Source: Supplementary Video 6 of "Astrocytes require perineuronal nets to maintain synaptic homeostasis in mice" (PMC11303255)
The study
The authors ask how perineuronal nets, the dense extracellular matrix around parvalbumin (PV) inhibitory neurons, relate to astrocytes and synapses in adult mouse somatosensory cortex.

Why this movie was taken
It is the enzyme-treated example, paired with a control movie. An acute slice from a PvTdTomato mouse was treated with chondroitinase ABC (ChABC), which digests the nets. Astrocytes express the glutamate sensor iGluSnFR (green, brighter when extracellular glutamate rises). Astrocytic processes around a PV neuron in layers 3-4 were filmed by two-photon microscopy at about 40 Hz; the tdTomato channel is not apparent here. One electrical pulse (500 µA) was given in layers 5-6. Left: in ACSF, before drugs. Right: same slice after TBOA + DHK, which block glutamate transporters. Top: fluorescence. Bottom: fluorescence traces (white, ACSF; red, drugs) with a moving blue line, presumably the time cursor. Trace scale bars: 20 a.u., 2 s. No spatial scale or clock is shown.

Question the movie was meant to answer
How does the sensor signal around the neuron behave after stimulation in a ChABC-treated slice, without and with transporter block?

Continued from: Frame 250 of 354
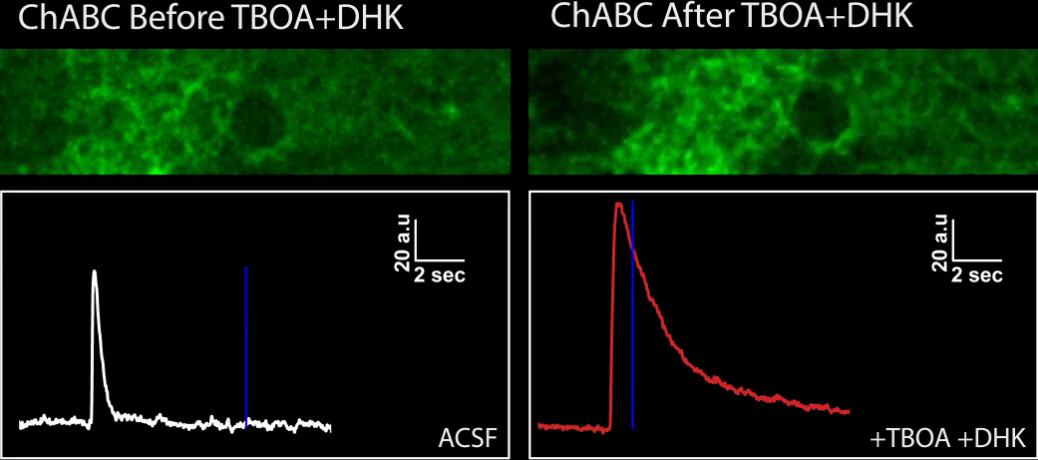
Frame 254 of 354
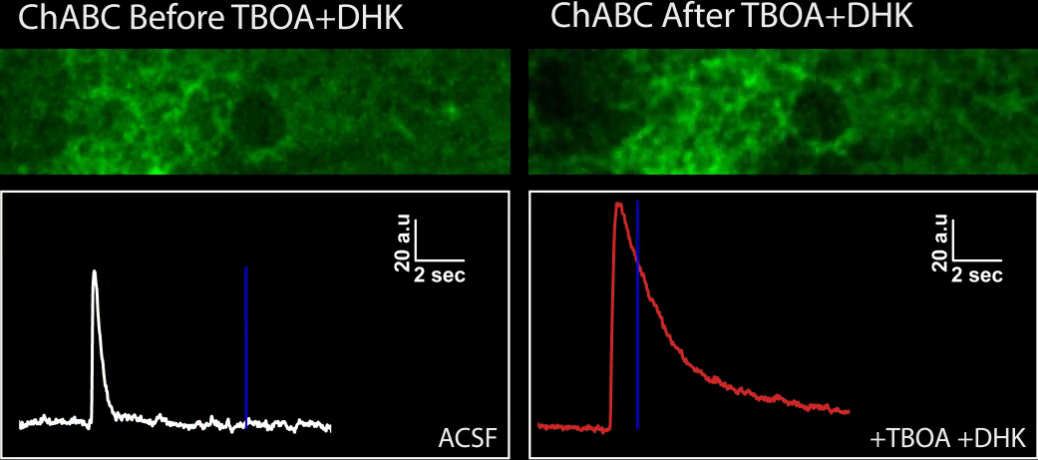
The transporter-blocked tissue still holds nearly 60% of its evoked signal about 1.3 s after cresting, which on the plotted scale is close to 90% of the ACSF peak. Over about 0.3 s the astrocytes' iGluSnFR signal slides from just over 30% to a little over 40% below its own peak. By that delay in ACSF, all but a few percent of the rise had gone, so transporters, probably mostly astrocytic, do most of the early clearance in this ChABC-treated slice.

The loss is no longer even. The neuropil between the dense territory and the cell body retains about two-thirds of its rise, against about 60% in the sparse neuropil farther away. More release near the neuron, release that ends later or slower escape from a crowded perisomatic space could cause this, and the sensor cannot separate them.

Elsewhere, glutamate persisting this long can desensitise AMPA receptors and activate presynaptic metabotropic receptors that curb release. Such feedback could help keep the decline free of a second rise here, but the sensor cannot test it. The ACSF recording remains stopped.

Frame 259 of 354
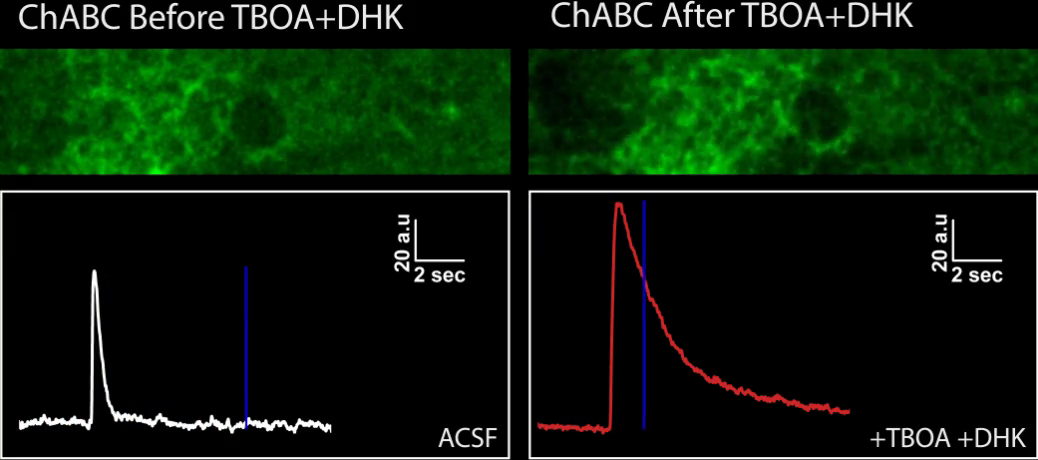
The transporter-blocked tissue has now lost half of its evoked glutamate signal, about 1.6–1.7 s after cresting, against roughly 0.25–0.3 s in ACSF. Over about 0.4 s the astrocytes' iGluSnFR signal drops from a little over 40% to just over half below its own peak, with no abrupt speeding up. A roughly sixfold slowing fits strong reliance on transporters after ChABC, although prolonged release could stretch the decay too.

The neuropil between the dense territory and the cell body now lags clearly, still holding nearly 60% of its rise while the sparse neuropil farther away is close to 40–45%. The lag is greatest on the side facing the dense territory and absent on the opposite side, so it does not mark the whole cell surface and is not obviously a matter of the former net alone.

TBOA and DHK both compete with glutamate for the transporters, so high glutamate could displace some drug and let a little uptake through, alongside diffusion. The signal cannot separate these two routes. The ACSF recording remains stopped.

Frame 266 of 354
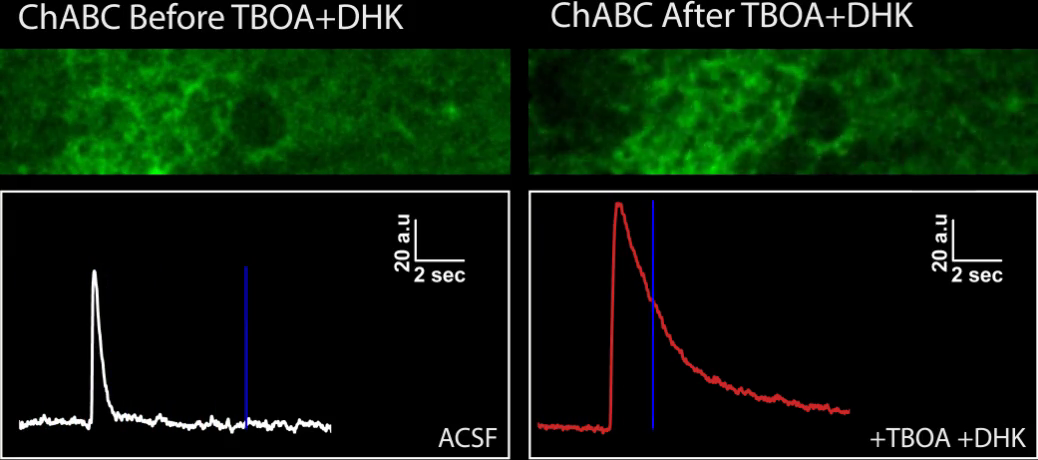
The transporter-blocked tissue has now lost about 60% of its evoked glutamate signal, and the loss is easing off as less remains. Over about 0.55 s the astrocytes' iGluSnFR signal falls from just over half to about 60% below its peak, some 2.2 s after cresting, leaving a little under 60% of the ACSF peak as plotted. The ACSF response was almost back at baseline by this delay.

A slowing of this kind is expected when removal scales with the glutamate left, as with diffusion down a shrinking gradient or residual transporters working well below saturation. Fading late release could look similar.

The neuropil between the dense territory and the cell body still outlasts its surroundings, holding some 45% of its rise against a little over 30% in the sparse neuropil, though the gap has stopped widening. Nets can hinder diffusion of some molecules in other work, but whether their digestion changed escape of glutamate here cannot be judged without the control movie. The ACSF recording remains stopped.

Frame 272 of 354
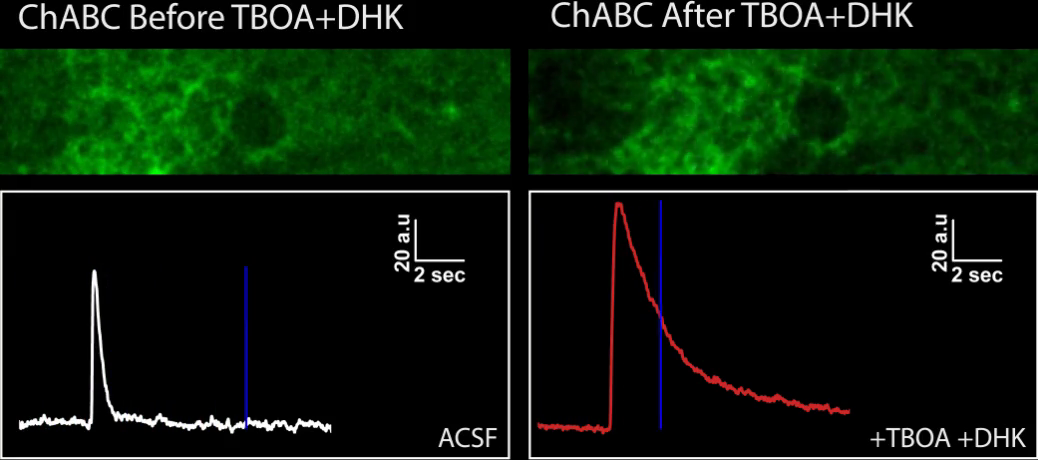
The transporter-blocked tissue now holds a little under a third of its evoked glutamate signal, about 2.7 s after cresting, or roughly half of the ACSF peak as plotted. Over these 0.5 s or so the astrocytes' iGluSnFR signal falls from about 60% to nearly 70% below its peak, a dimming well beyond flicker.

The loss is slower than just after the plateau, but as a share of the signal left it has stayed near 40% per second. This strengthens the idea of removal proportional to glutamate. Diffusion would probably contribute, and so could residual uptake: competitive blockers raise the glutamate level needed to saturate transporters, keeping any leftover transport roughly proportional. The sensor's own nonlinearity makes this only a rough test, and fading release could mimic it.

The neuropil beside the cell body is catching up, now at about 35–40% of its rise against a little under 30% in the sparse neuropil. Glutamate there was delayed rather than trapped. The ACSF recording remains stopped.

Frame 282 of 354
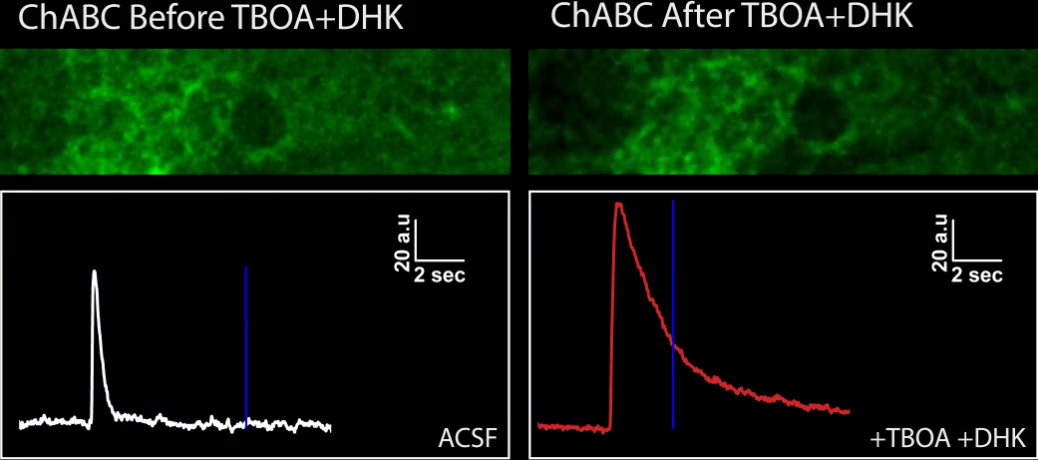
The transporter-blocked tissue keeps removing glutamate, but it still holds nearly a quarter of the evoked signal about 3.5 s after cresting. Over about 0.8 s the astrocytes' iGluSnFR signal falls from nearly 70% to about 75% below its peak, leaving roughly a third of the ACSF peak as plotted. The neuropil beside the cell body has now come level with the dense territory farther from the cell, ending its lag; the sparse neuropil remains only slightly lower.

Brain tissue has no known extracellular enzyme that quickly destroys glutamate, as acetylcholinesterase destroys acetylcholine. With uptake blocked, the remaining routes are mainly diffusion, including towards the slice surface and bath, and any transport escaping the drugs.

As a share of what remains, the loss has slowed little so far, in keeping with roughly proportional removal. The ACSF recording remains stopped.

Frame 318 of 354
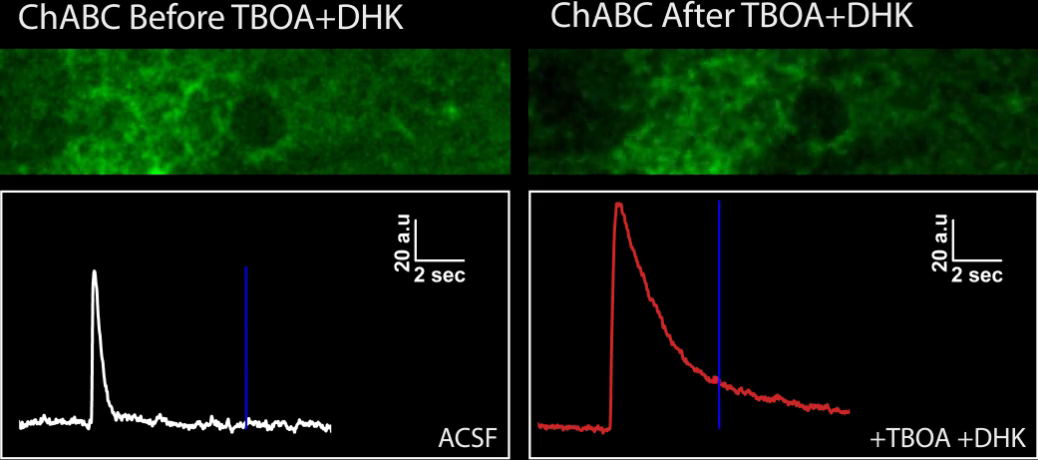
The transporter-blocked tissue enters a much slower phase of glutamate removal. Over about 2.8 s the astrocytes' iGluSnFR signal falls only from about 75% to a little over 80% below its peak. It drops to about a fifth of the peak, then pauses and even regains some 2% of the peak between about 4.2 and 5.3 s after cresting, before sinking again. Some 6.4 s after cresting, it still holds about a quarter of the ACSF peak as plotted. Processes beside the cell body and in the dense territory follow nearly the same course, so no lingering pocket is evident beside the neuron.

The loss now slows even as a share of what remains, which weakens my earlier idea of simple proportional removal. Sensor saturation would tend to bend the curve the other way. Diffusion is a good candidate: as glutamate spreads through a broad activated region, its gradients flatten and some drifts back in from neighbouring tissue. Low-level, asynchronous release, perhaps from continuing network activity, could also feed this tail and the pause. The pause is too small, and too likely to reflect a slight change of focus, to count as a second burst; the plotted trace shows no matching rise. The ACSF recording remains stopped.

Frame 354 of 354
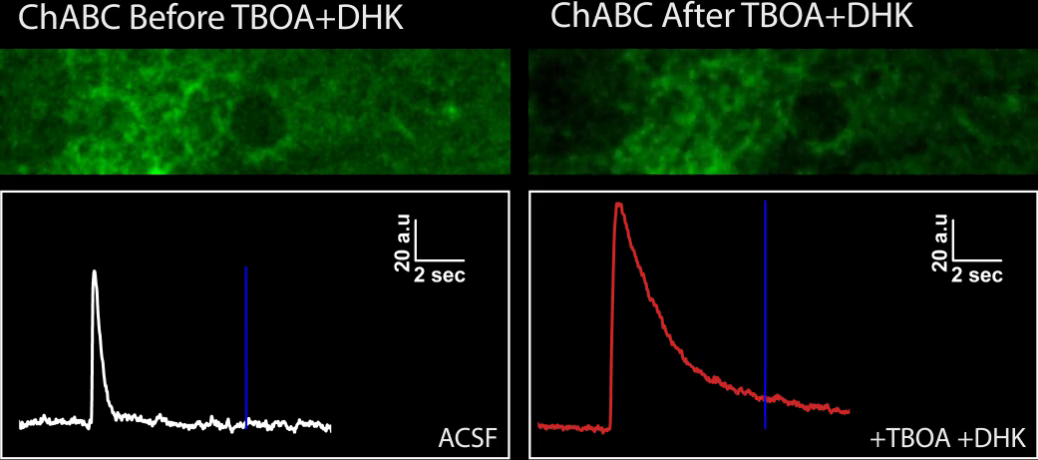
With uptake blocked, glutamate removal is still incomplete when the movie ends, about 9 s after the peak. Over these last 2.8 s the astrocytes' iGluSnFR signal falls from a little over 80% to about 90% below its peak, leaving roughly 15% of the ACSF peak as plotted. The dense processes dim slightly, and the rim along the cell body shows no lasting difference from its surroundings.

The sensor itself is unlikely to be creating this tail, since it followed the return to near baseline within about a second in ACSF. Bleaching would lower the signal rather than prop it up. Slow diffusion and residual transport are probably still removing glutamate, perhaps against weak ongoing release; no second burst appears. The plotted trace ends slightly lower, at about 7% of its peak, so the exact size of the tail is uncertain. The images have by now probably reached the trace's end, although the cursor has not.

In this ChABC-treated slice, then, rapid clearance depends strongly on transporters. Whether net digestion changed that dependence still requires the control movie and replicates.

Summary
Astrocytes wrap synapses and neuronal cell bodies with fine processes whose transporters bind released glutamate and carry it inside; here iGluSnFR on their membranes reports the glutamate outside. In this ChABC-treated slice, the tissue stays quiet for about 4.5 s in ACSF. The evoked glutamate signal then rises within about 0.16 s across the whole field, probably through near-synchronous release at many synapses. It loses half its height in 0.25–0.3 s, nears baseline in about 0.8–1 s, and shows no second burst during the next 8 s of recording.

With TBOA and DHK, the tissue is again quiet for just over 4 s and the onset is just as abrupt. The peak is about 1.5 times larger as plotted, with a brief plateau. Half the signal takes about 1.6 s to go, and a slower tail still holds about 10% of the peak when playback ends, about 9 s after cresting. Diffusion and leftover transport probably do the remaining clearing.

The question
The movie answers its own question clearly for this one example. Without blockers, the sensor signal around the ChABC-treated neuron is brief (rise at frames 57–58, mostly cleared by 68, at rest by 123). With blockers it is larger and far longer (rise at 235–236, half gone by 258, still raised at 354). The images support this directly. In ACSF the plotted trace follows the signal averaged over the whole field, and in both conditions the images run about 1.5 times faster than the moving cursor, so times read at the cursor are too short. Because the two panels are displayed differently, the larger peak rests on the trace alone. Rapid clearance therefore depends strongly on transporters here.

The paired control movie, with nets intact, shows the same kind of response. As plotted, its signal halves in about 0.24 s in ACSF and about 1.1 s with blockers, falling to 10% by about 2.2 s rather than the 7 s or so plotted here. That would fit slower removal or longer release after net digestion, but one slice of each, with different territories and possibly different release, cannot establish it; replicates are needed.

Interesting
First, blockade raises the peak as well as prolonging the decay. Transporters may capture much glutamate before the sensor does, or blockade may increase network firing and release. The difference is clear in the plotted pair; the cause is uncertain. Recording field potentials, and repeating with postsynaptic receptors blocked, would separate these.

Second, the blocked decay slows even relative to what remains from about 3.5 s, giving a long tail with a brief pause at about a fifth of the peak. Back-diffusion from surrounding tissue or persistent release could cause the tail; a slight focus change could explain the pause. The slowing is fairly clear, its cause a guess. Stopping firing with a brief inhibitory light pulse after the peak, or uncaging glutamate in spots of different sizes, would test each.

Third, the neuropil between the dense astrocytic territory and the cell body clears later than its surroundings. With blockers it still holds nearly 60% of its rise when the sparse neuropil is near 40–45% (frame 259), and it catches up with the dense territory by about frame 282. A smaller lag appears in the same place in ACSF. Denser or longer release there, or slower local escape, could explain it. Confidence that the lag exists is moderate, since it recurs in both recordings; confidence that it concerns the neuron or its net is low, because it lies mainly on one side of the cell. Repeated trials, and the same map around neurons with intact nets, would test it.

